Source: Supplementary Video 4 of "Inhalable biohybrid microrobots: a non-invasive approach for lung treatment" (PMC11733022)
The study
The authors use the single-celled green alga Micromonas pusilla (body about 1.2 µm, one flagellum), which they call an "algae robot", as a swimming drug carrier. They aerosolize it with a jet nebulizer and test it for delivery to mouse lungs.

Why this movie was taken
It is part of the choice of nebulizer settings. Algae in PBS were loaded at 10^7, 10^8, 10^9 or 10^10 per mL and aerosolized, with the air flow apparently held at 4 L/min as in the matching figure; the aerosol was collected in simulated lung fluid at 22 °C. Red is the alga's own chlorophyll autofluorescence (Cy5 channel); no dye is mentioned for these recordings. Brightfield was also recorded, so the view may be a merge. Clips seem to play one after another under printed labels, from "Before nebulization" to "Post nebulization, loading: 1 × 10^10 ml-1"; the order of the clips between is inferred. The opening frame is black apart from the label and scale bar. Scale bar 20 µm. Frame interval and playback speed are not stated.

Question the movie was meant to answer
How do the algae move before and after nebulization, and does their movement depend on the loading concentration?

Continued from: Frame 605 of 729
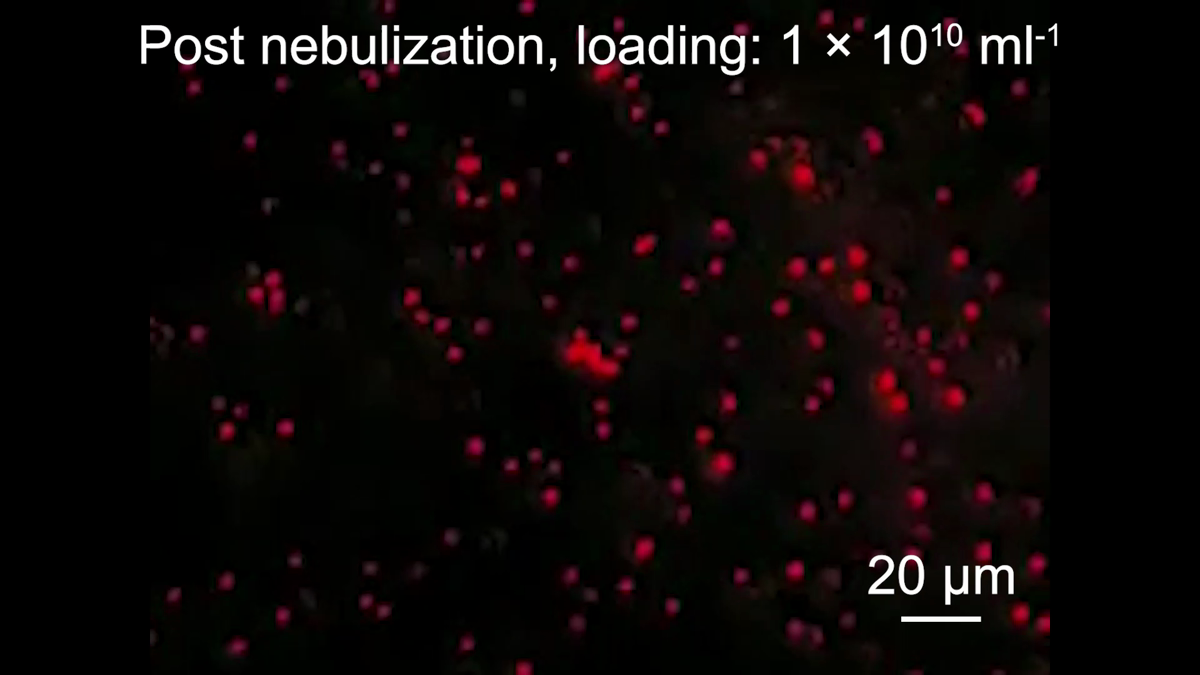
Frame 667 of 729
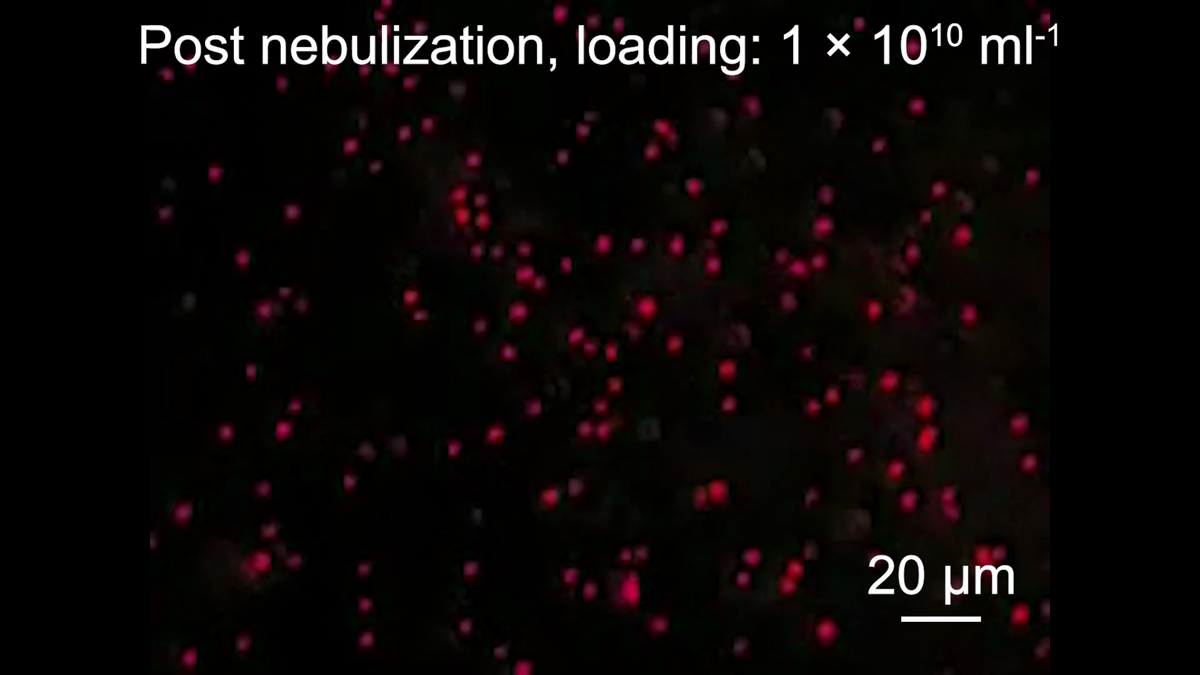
At 10^10 per mL the algae are mobile too, but at the reduced pace seen at 10^9: travelling cells cover about 2.1 µm every two frames, roughly half the step of the un-nebulized ones. Nearly half of the followed cells barely move, and about thirty stay fixed, probably attached or immotile. Neighbours share almost no heading, and the few full circles are nearly all clockwise, so many cells probably still have a beating flagellum. Tight circling is much rarer than before nebulization. Even the most crowded loading therefore does not abolish swimming, but it goes with slower movement, unless this clip is simply played more slowly.

Close contact is again mostly temporary. The central mass breaks into separate cells within a few frames, which argues against a firm aggregate from shared droplets. About ten cells then gather at the right, over roughly 25 µm, and soon scatter.

The haze at the right also thins, favouring defocused cells moving away over leaked pigment, though dispersal or bleaching of pigment could look similar.

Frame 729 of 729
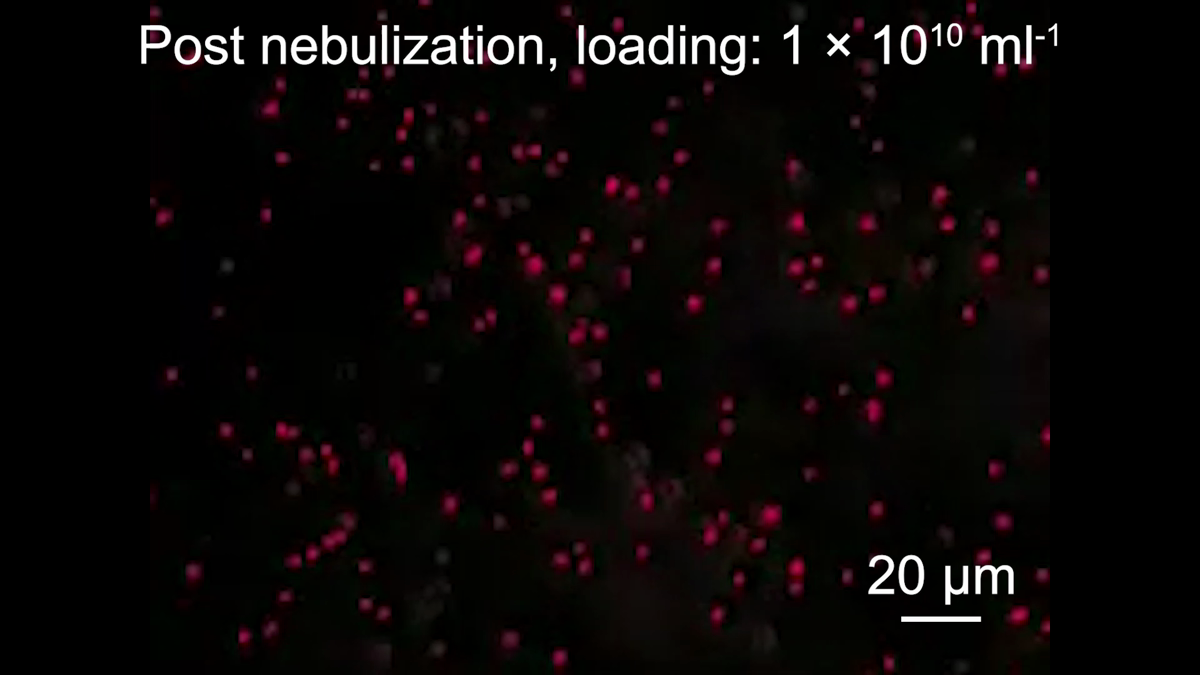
The algae loaded at 10^10 per mL keep swimming until the movie ends, at about 2.1 µm every two frames, while nearly half of the followed cells barely move and more than thirty hold their positions, probably attached or immotile. The occasional full circles are all clockwise, as they were before nebulization, so the handedness of swimming is preserved even where the pace is not. One slow cell right of centre follows a shallow arc toward the upper margin for about 20 µm. Fixed neighbours below it do not follow, so weak flagellar propulsion would explain it, although local drift remains possible.

Five or so cells form a short file at the lower left in the final view, too late to tell whether they adhere. Diffuse patches keep appearing elsewhere, which favours defocused cells over leaked pigment.

Across the movie, swimming persists after nebulization at every loading. At 10^7 and 10^8 it matches the un-nebulized cells in step length and in tight clockwise circling; at 10^9 and 10^10 steps are about half as long, a larger share of cells is stationary and tight circling is rare. Whether loading itself causes this is not shown, because playback speed, cell density and height above the surface may differ between the clips.

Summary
*Micromonas pusilla* swims with one flagellum, and sustained travel is better evidence of function than chlorophyll, which marks pigment rather than life. After a blank title (frame 77), about three quarters of the un-nebulized algae that can be followed swim, by roughly 4 µm every two frames (frames 79–203). Many trace clockwise circles about 9 µm across, among straighter routes. After nebulization at 10^7 (frames 211–333) and 10^8 per mL (343–463) the step, the circles and the moving share are almost unchanged, so many of these naked cells kept a working flagellum, although none is resolved. At 10^9 (473–595) and 10^10 per mL (605–729) the algae still swim, but steps are about half as long, nearly half of the followed cells barely move, and tight circling is rare. Neighbours share almost no heading, so flow adds little to most cells. The clearest straight run, about 110 µm, comes at 10^8 (frames 361–393). Most close groups scatter again.

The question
The movie answers in part. Algae swim before nebulization and after it at every loading. Median steps of travelling cells per two frames are 4.1 µm before, 4.3 µm at 10^7, 4.2 µm at 10^8, 2.3 µm at 10^9 and 2.1 µm at 10^10. The share of nearly stationary cells is about a quarter in the first three clips and just under half in the last two. Movement therefore differs between the lower and the two highest loadings. If playback is real time at 30 frames per second, 4 µm steps mean about 60 µm/s, but the rate is not stated and may differ between clips. Slower playback could explain the shorter steps, but not by itself the rarity of tight circles; the stationary share remains higher, about 40%, when steps are compared at matched length. The movie does not show that loading is the cause: each loading has one clip, cell density and perhaps focal height differ, and there is no killed-cell control. The un-nebulized and 10^8 recordings also appear in the companion air-flow movie, the latter as 4 L/min, so they are not independent repeats there.

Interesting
First, every full circle tracked over a whole clip turns clockwise, before and after nebulization (111 of 111). I am confident of the shared handedness. It suggests chiral swimming near a surface, as known for *E. coli* beside a solid wall (PMC4438609), but the surface and mechanism in this alga are guesses. Imaging at set heights, in deep chambers and at an air interface, would test them.

Second, movement is weaker and circles are rarer at 10^9 and 10^10. I am sure of the difference between clips, unsure of its cause. Crowding, spent ATP, damaged flagella, adhesion or another focal height could contribute. Repeats with stated frame rates, all diluted to one density before filming, with flagellar staining and a viability dye, would separate these.

Third, close groups usually scatter: at 10^7 four cells meet and part within about six frames (around frames 301–307), and at 10^10 a central mass separates (605–617). The cells may adhere poorly, or merely overlap in depth. I am moderately sure that most groups are temporary. Fast three-dimensional tracking would show whether cells touch.

